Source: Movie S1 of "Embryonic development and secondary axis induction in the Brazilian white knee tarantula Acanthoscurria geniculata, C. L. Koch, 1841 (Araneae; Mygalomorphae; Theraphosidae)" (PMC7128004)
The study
The author describes development of this spider in fixed and live embryos, with time-lapse recording, gene expression analysis, and tissue grafting and bead insertion experiments.

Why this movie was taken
It is part of the basic description of early development (stages 1 to 6) in unmanipulated embryos. Two embryos are filmed side by side, in side view via a 45-degree mirror, glued to a dish membrane under oil at about 25 °C. There is no fluorescent marker; contrast and colour are those of the egg itself. The chorion was left on and appears as whitish, granular material on the vitelline membrane. The embryos lie just below the oil surface, so a reflection of each appears at the top of the frame. Filming starts at mid stage 1, when polygonal fields of the egg cortex are already present. The clock (bottom right) is in minutes, 0 to 15380, about 10.7 days. No scale bar in the frames shown.

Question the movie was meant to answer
How do the surface and shape of the embryo change during early development, where and when, and do both embryos behave alike?

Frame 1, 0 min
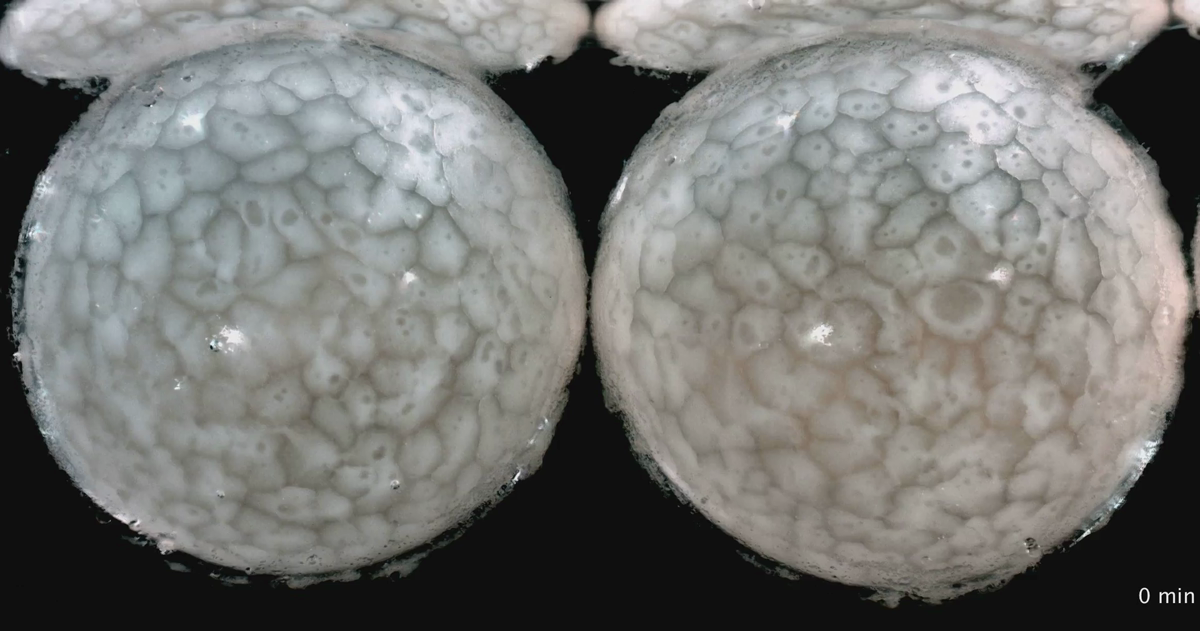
Each embryo is a large, yolk-filled tarantula egg enclosed by its vitelline membrane. In other spiders, the early nuclei divide inside the yolk, each surrounded by a small island of cytoplasm (an energid). They then rise to the surface and form a thin blastoderm. Cells later gather on one side as a germ disc, where a small cell cluster, the cumulus, helps set the dorsoventral axis before the germ band forms. Filming both eggs undisturbed for almost 11 days tests when and where such changes reshape this species' surface, and whether siblings keep the same timetable.

At mid stage 1, neither embryo shows an embryonic axis. Irregular polygonal fields cover the whole visible side of both, with no germ disc, and both eggs are nearly spherical. The upper third or so looks greyer and more translucent than the rest, most clearly in the second embryo; dense yolk has probably settled below, as described for the related tarantula Brachypelma albopilosum in the same study.

The fields are divisions of the egg cortex and should not be read as blastoderm cells. The small dark spots inside many fields, often several to a field, are too uneven in number for nuclei; in B. albopilosum, small black spots in the fields mark where strands from the deep energids attach to the cortex, and some here are probably the same. The largest discs, including one very big one in the second embryo, look more like droplets or vacuoles. The energids presumably still lie deeper, hidden by the opaque yolk.

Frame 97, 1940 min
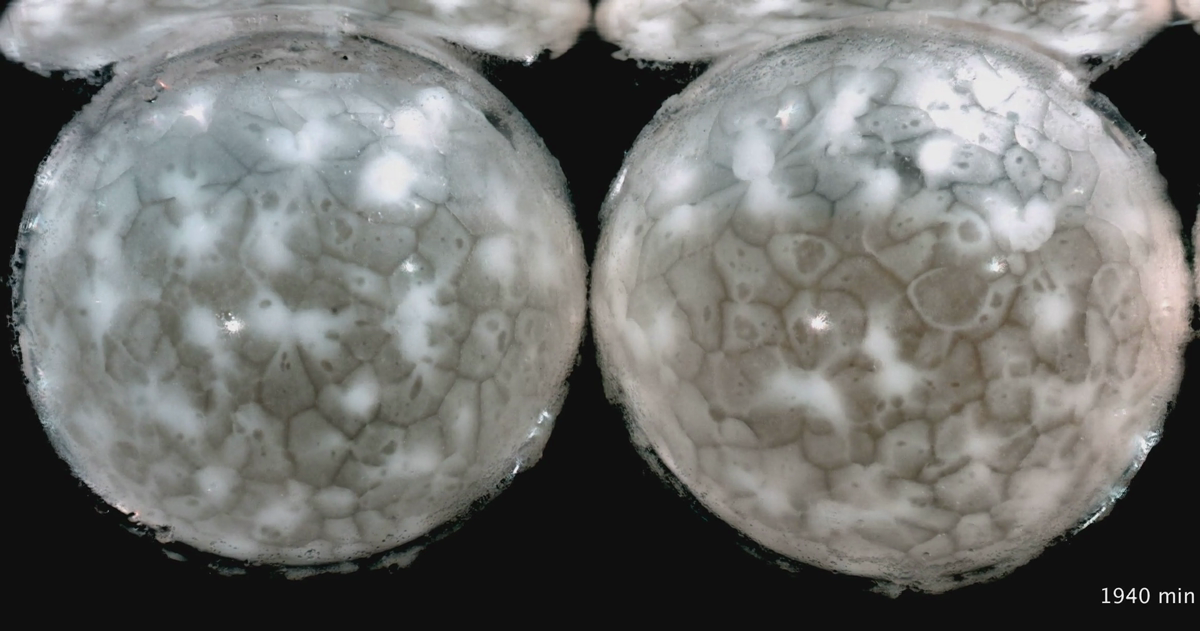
Energids are probably now nearing the surface in both embryos. For roughly the first 660 min the cortex changes little. Diffuse pale patches then brighten from below, becoming plain in the first embryo by about 980 min and in the second by about 1300 min. The patches are scattered, not gathered at one pole, so no axis is visible yet.

Polygonal fields bordering the patches are drawn into wedges pointing at them, making star-like figures, and some old outlines vanish. This suggests that each arriving energid, with its cytoplasm and the strands that tie it to the cortex, pulls on or reorganises the fields; local contraction of the cortex could look similar. In the translucent upper part, dark polygon outlines still cross in front of bright patches in the second embryo, so energids there probably stop below the cortex, at the top of the dense yolk. The same arrest is described for the related B. albopilosum. Cortex between patches darkens, perhaps because pale material gathers into them. Some patches are elongated or lobed by 1940 min, possibly through division or merging, but no nuclei are resolved.

The second embryo's large disc persists independently of the patches, supporting its reading as a droplet or vacuole. A clear gap opens beneath the vitelline membrane at the top of the first embryo by 1620 min, so its upper cortex is beginning to pull away.

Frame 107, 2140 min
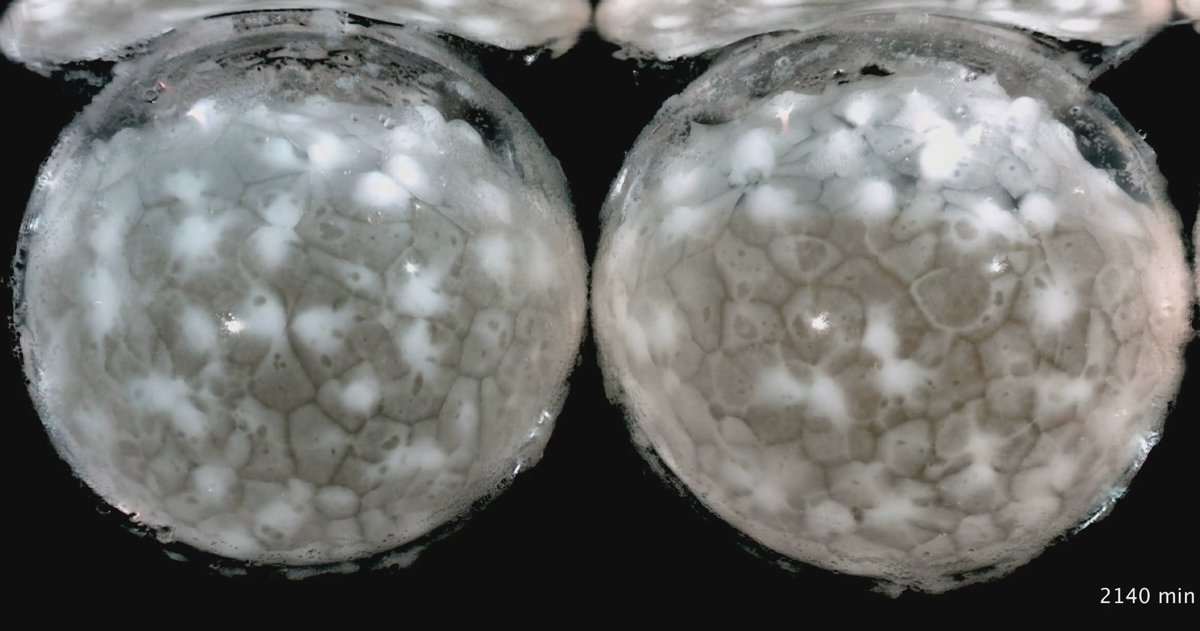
Both eggs are now contracting from the top, and some of their energids are probably dividing. The membrane keeps its outline while the translucent upper cortex drops away from it, so the perivitelline space opens there and not around the lower egg. The first embryo's gap deepens; the second opens its own on one upper flank from about 1940 min and across the top by about 2100 min, roughly 400 min after its sibling. The upper cortex probably collapses onto energids that stopped at the surface of the dense yolk, as described for the related B. albopilosum, while the fluid of the former cap passes into the new space. The freed surface is therefore knobbly where it drapes over energids.

Meanwhile, elongated or lobed pale patches resolve into rounder pairs. The first embryo's central band is split by a dark seam by 2020 min, and a lobe in the second embryo's upper half rounds up and separates by then. This favours division over merging, although no nuclei or spindles are visible, and the seams need not be complete cell membranes. The patches remain scattered, with no germ disc.

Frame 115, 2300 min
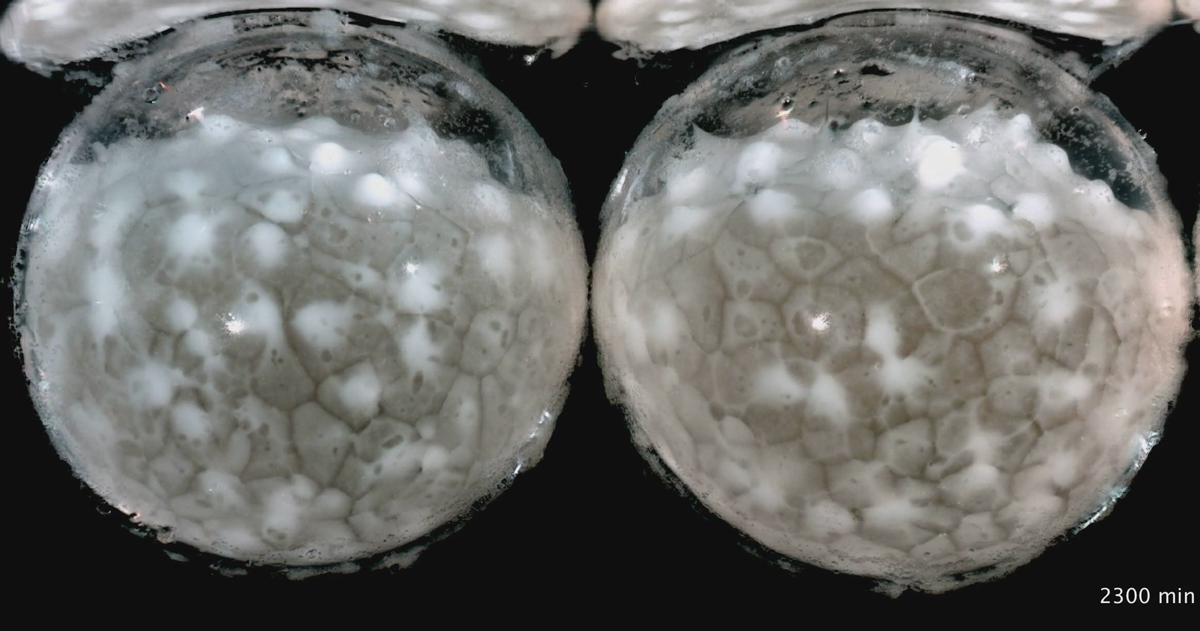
Both embryos continue their contraction, and the second has nearly caught up with its sibling. Its translucent upper cortex sinks steadily throughout these 160 min while the membrane keeps its outline, and polygon outlines still lie across the bright patches as the layer comes down on them. The second egg's surface does not detach cleanly: from about 2220 min, and clearly by 2300 min, a few points are drawn into thin spikes toward the membrane. These are probably local adhesions being stretched as the cortex recedes; a similar strand is left behind in the contracting eggs of B. albopilosum.

Many knobs on the freed surface coincide with pale patches, so the collapsing cortex probably moulds itself over the energids beneath. Adhesion between knobs may exaggerate the relief.

In the first embryo, the ragged patches low on one flank become smaller, rounder units, consistent with further division. The second embryo's central paired patches stay joined, and its polygonal fields hardly change below the contracting cap. Neither embryo shows an axis.

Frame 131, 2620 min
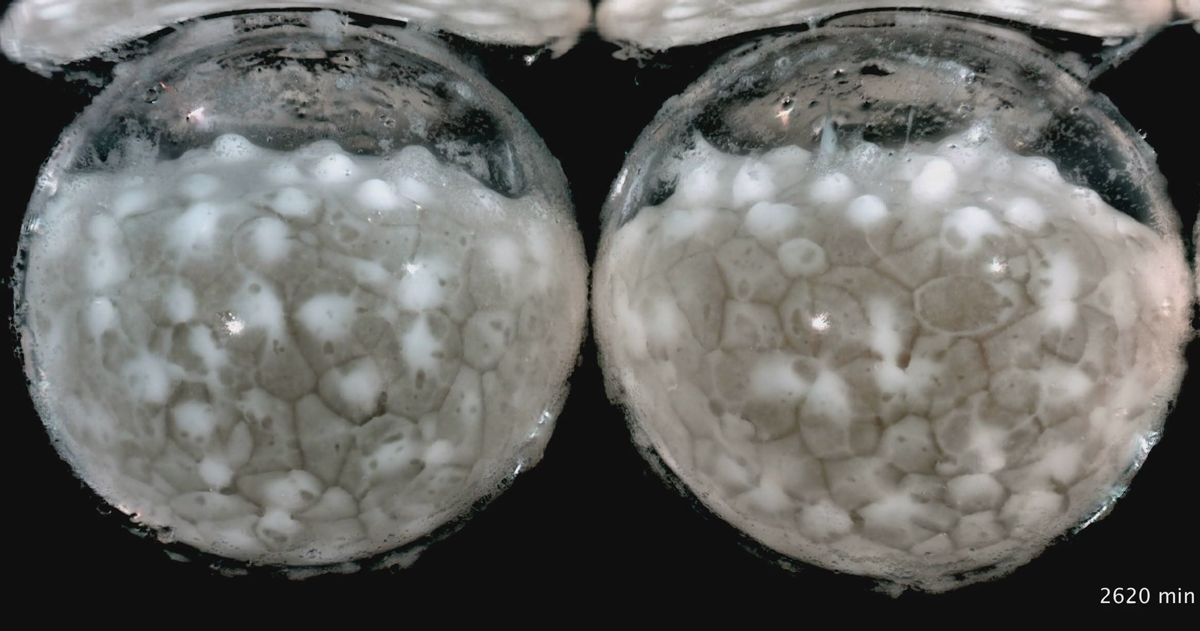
Both embryos are completing their contraction inside the unchanged vitelline membrane: the freed top has now fallen by about a fifth of the egg's height, and the translucent cap has gone. Its former cortex lies directly on the energids, so many pale patches there stand out as smooth, rounded domes. The second embryo's tethers to the membrane lengthen and some broaden, as expected if remaining adhesions are stretched by the receding surface.

The second embryo's lower cortex is now being remodelled too. One angular field with a dark core rounds up and whitens between about 2460 and 2580 min, perhaps as an energid and its cytoplasm fill it from below, while the large disc's field stretches sideways. Beside the central paired patches, a dark notch becomes clear by about 2540 min and deepens; the first embryo forms a similar cleft below one patch. These are probably local infoldings under cortical tension. They could be early furrows, but the second embryo's pair stays joined, so they do not show complete division. Patches remain scattered over the lower egg, with no visible embryonic axis.

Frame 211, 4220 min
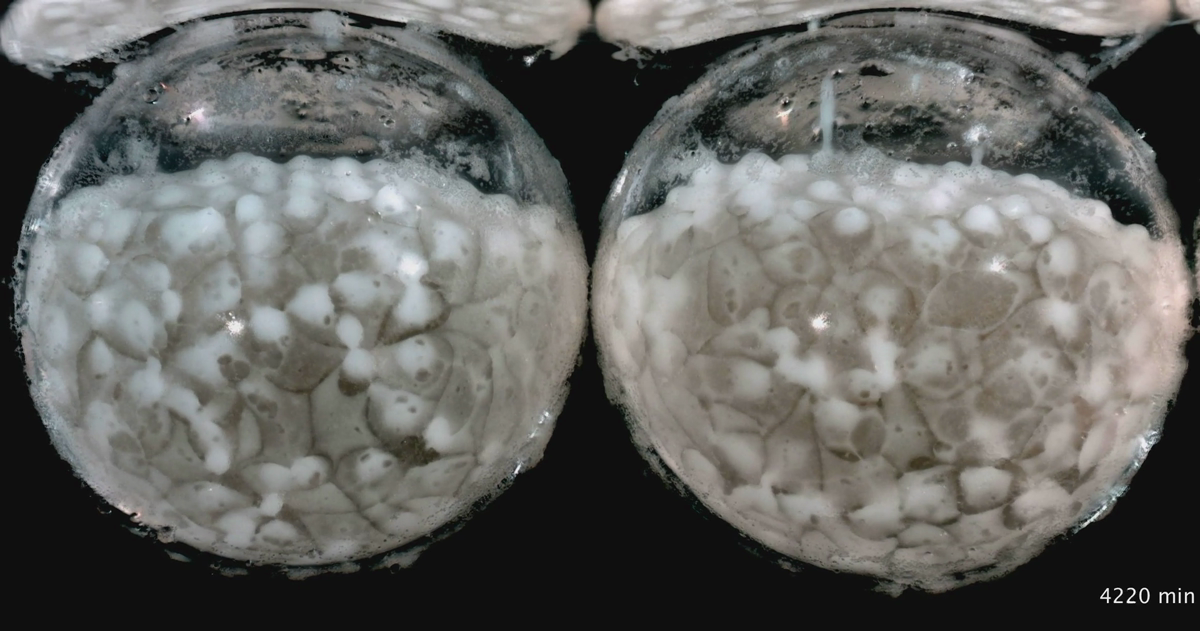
Energids in both embryos are probably still multiplying and spreading through the cortex, while the contraction has all but ended. The freed upper surfaces sink only slightly over 1600 min, but their few broad domes give way to many smaller, closely packed ones. In the first embryo, an elongated patch on one side separates into rounded units by about 3140 min; its central neighbour gains a linked partner by about 3420 min, and two small touching patches appear between older ones by 4220 min. These staggered changes suggest that its divisions are only loosely coordinated, though new energids may also be rising from the yolk.

The second embryo behaves differently: much of its surface rearranges together up to about 3000 min, including its central pair, which pinches apart around a dark gap, and then little changes until a new bout begins after about 4100 min. This fits division in rounds, separated by a long quiet phase.

Many patches now bulge with sharp, dark lower margins, and the first embryo's clefts deepen and widen, particularly low on one flank from about 3700 min. Cortical contraction or early cell boundaries could produce this; complete cellularisation remains unproven. The second embryo's large disc persists, while most of its tethers have disappeared, leaving one conspicuous strand and a shorter one. Neither embryo has a germ disc.

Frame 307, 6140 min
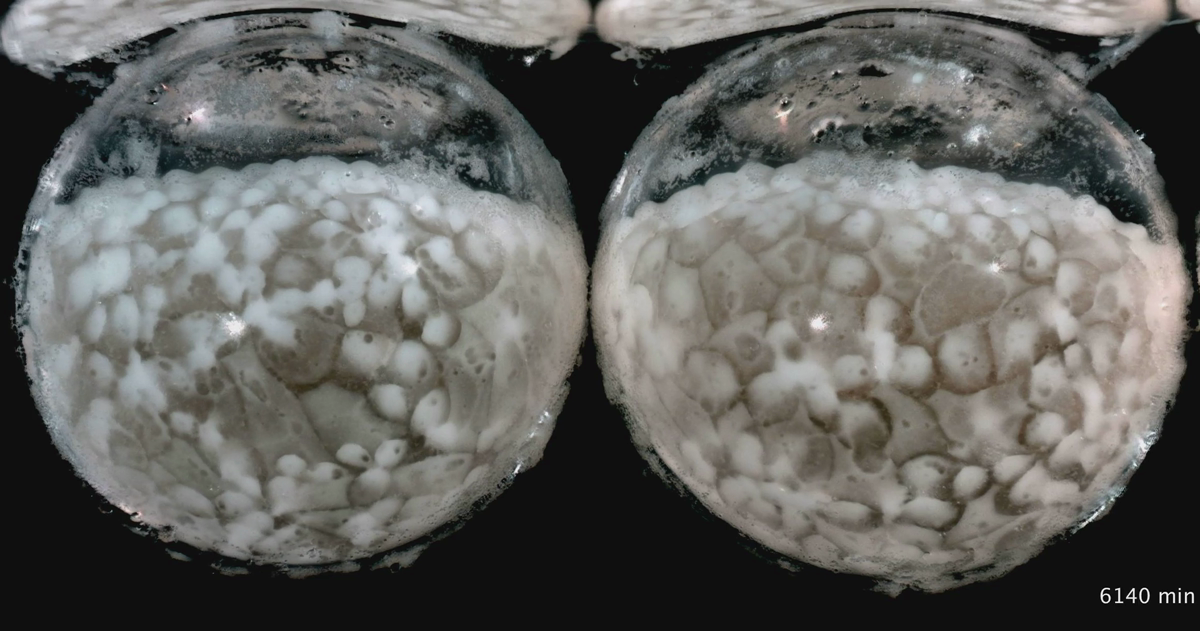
Energids in both embryos are probably still dividing, as their cytoplasm is parcelled into smaller surface units, but the two eggs pace this differently. The second passes through one concerted bout, from about 4200 to 4700 min, in which central mounds multiply and small domes appear on its lower flank; then it is nearly still until about 6100 min. The first changes in smaller, more frequent episodes spread across its surface. Its broad central patch and neighbours give way to a chain of small, linked mounds between about 5180 and 5820 min, and large domes low on the egg are replaced by clusters of smaller ones by 6140 min, some still carrying dark spots, as expected if these are shared out with the cytoplasm. New energids rising from the yolk could also add units.

Pale mounds now crowd the first embryo's upper half, while broad, yolk-coloured fields remain exposed lower down. This may be an early regional bias, but it is not a germ disc. The second embryo's large disc persists throughout.

The contraction has nearly stopped. The second egg's last conspicuous tether shortens from about 4540 min and is gone by 5500 min, probably detaching and retracting.

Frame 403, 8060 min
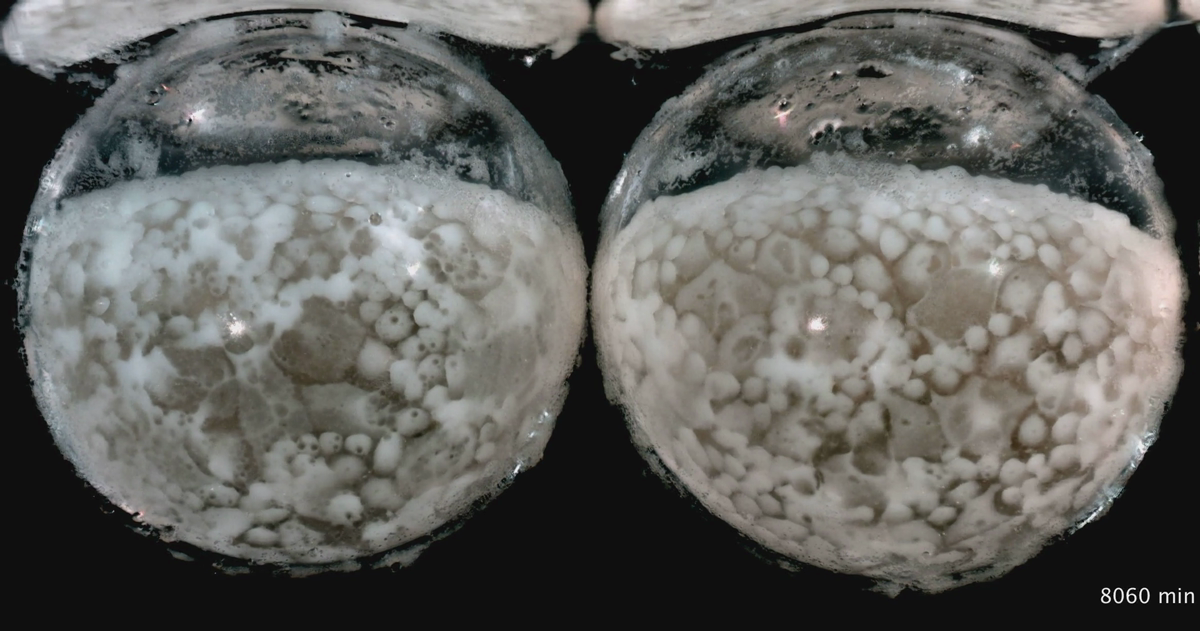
Energids in both embryos are probably still dividing, so the cytoplasm at the surface is shared among more and smaller units. The second embryo does this in two further concerted bouts, about 6200–6800 min and 7700–8050 min, with a quiet phase between. In the first bout small domes crowd its lower flank, and its broad central mounds have broken into a cluster of small, rounded ones by the end of the second. With the bout near 4500 min, this spaces the rounds about 1400 to 1900 min apart, as expected of a slow, loosely synchronous division cycle. The first embryo is again less concerted: a large spotted mound low on the egg gives way to a row of small ones between about 7420 and 7740 min, and neighbours higher on that flank also subdivide. Several of the row's mounds carry one dark spot each, but others have none or several, so nuclei are not established.

Large yolk-coloured fields persist in both eggs, including the second's big disc. In the first, pale strands spread between such fields, probably cytoplasm extending along their borders. Coverage is therefore uneven, without a continuous blastoderm or germ disc. Egg volume is essentially stable.

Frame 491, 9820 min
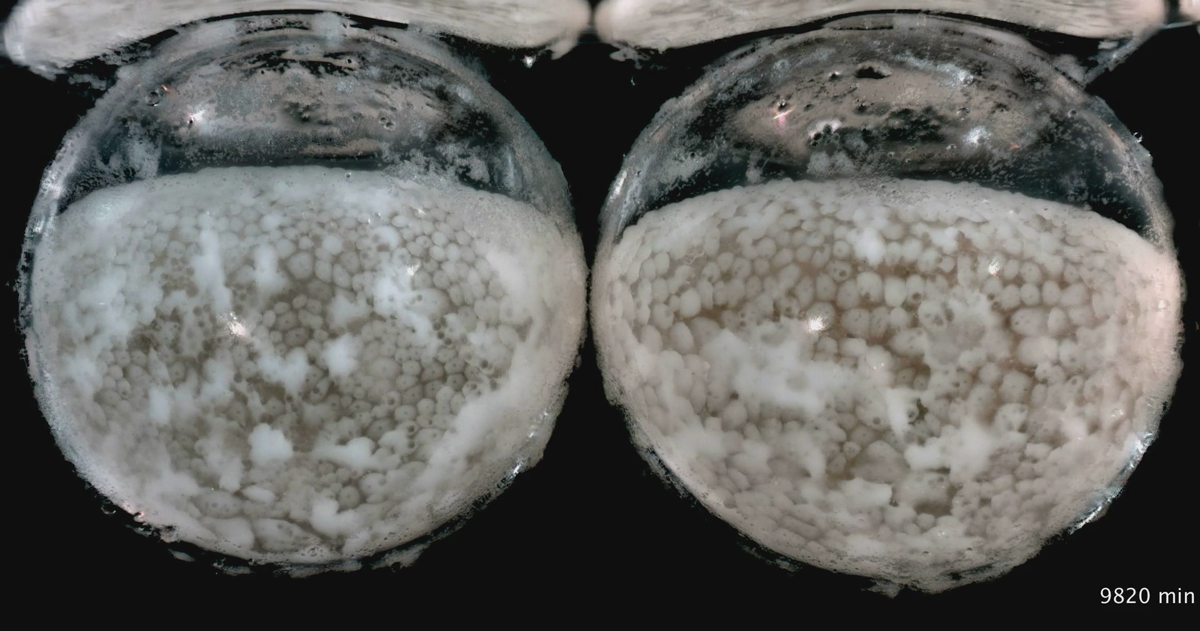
Both embryos are now probably dividing their remaining open surface into a patchy, blastoderm-like layer. In the first embryo, small rounded units multiply beside the large central yolk field from about 8660 min. The field shrinks and fragments, and by 9820 min closely packed units occupy much of its area. Continued energid division with lateral spreading would explain this, though the old fields may also be partitioned in place. The second embryo's upper half acquires similar, more even units, but its large disc keeps a clear outline until about 9220 min and then breaks up, so siblings follow the same course with local differences in timing.

From about 8800–9000 min the visible surface of both eggs also begins to slide downward inside the motionless membrane, by about a tenth of the egg's width in the first and somewhat less in the second. Units and patches move together, so either the egg turns or its surface layer spreads from above; the near-simultaneous start leaves a shared external trigger possible.

Many of the first embryo's units carry a central dark speck; this regularity makes nuclei more plausible than before. Bright, irregular patches persist in the first embryo and broaden centrally in the second from about 9220 min. They may be pooled cytoplasm or groups of whiter cells, and form no germ disc. The upper surfaces smooth as smaller units replace knobs.

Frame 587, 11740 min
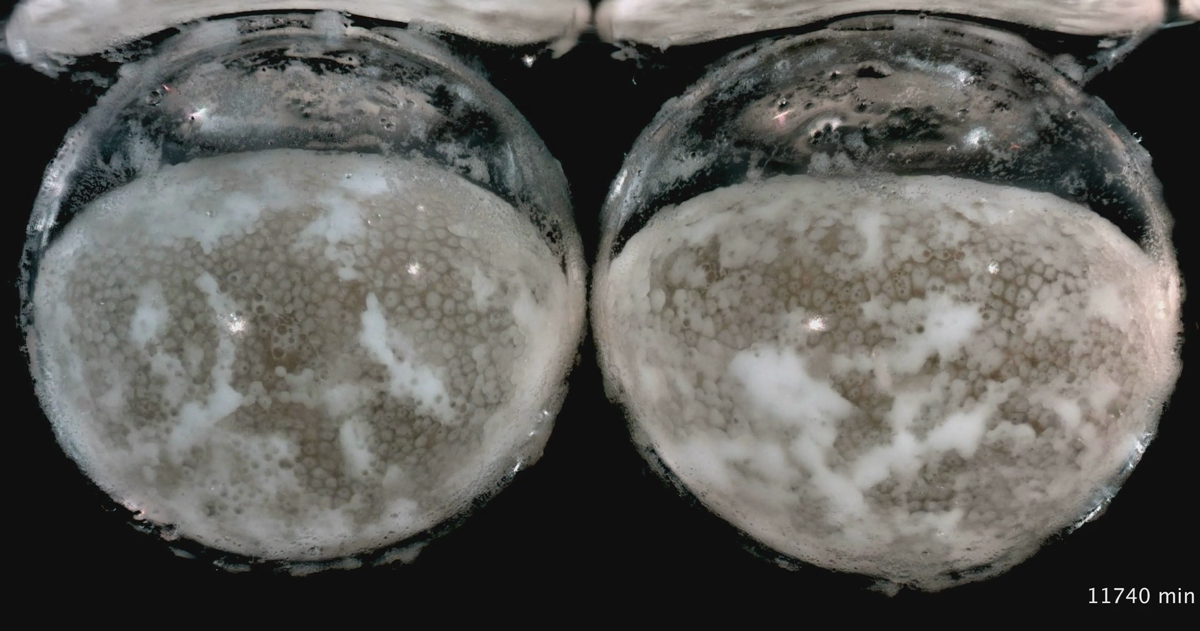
Both embryos are probably completing a finer, more continuous blastoderm-like layer while their surfaces begin to round up. In the first embryo, the mixed mounds of 9820 min become many small, similar, tightly packed units across much of the visible side by about 11100 min, consistent with further division. The second follows later: its coarse upper mounds become finer mainly by 11740 min, with larger ones remaining on one flank.

Bright patches coalesce into long streaks in the first embryo and branching bands in the second. In the study's close-up of the first embryo near this time, such pale areas include individual whitish cells, which the author reports become migratory at gastrulation. The bands are therefore probably groups of these early distinct cells, not loose yolk or cytoplasm.

Units and streaks keep sliding down together in the first embryo, in two spells before about 10200 min and after 11200 min, adding roughly a sixth of the egg's width. This shared movement argues against pale material flowing alone and favours a turning egg or a shifting surface layer. The second embryo drifts down too until about 10800 min, then reverses and climbs from about 11400 min.

The first egg's top rises slightly from about 10460 min while its shoulders draw in, so reshaping under tension in the new layer is likelier than simple swelling. The second egg domes only slightly. No bounded germ disc or cumulus is recognisable.

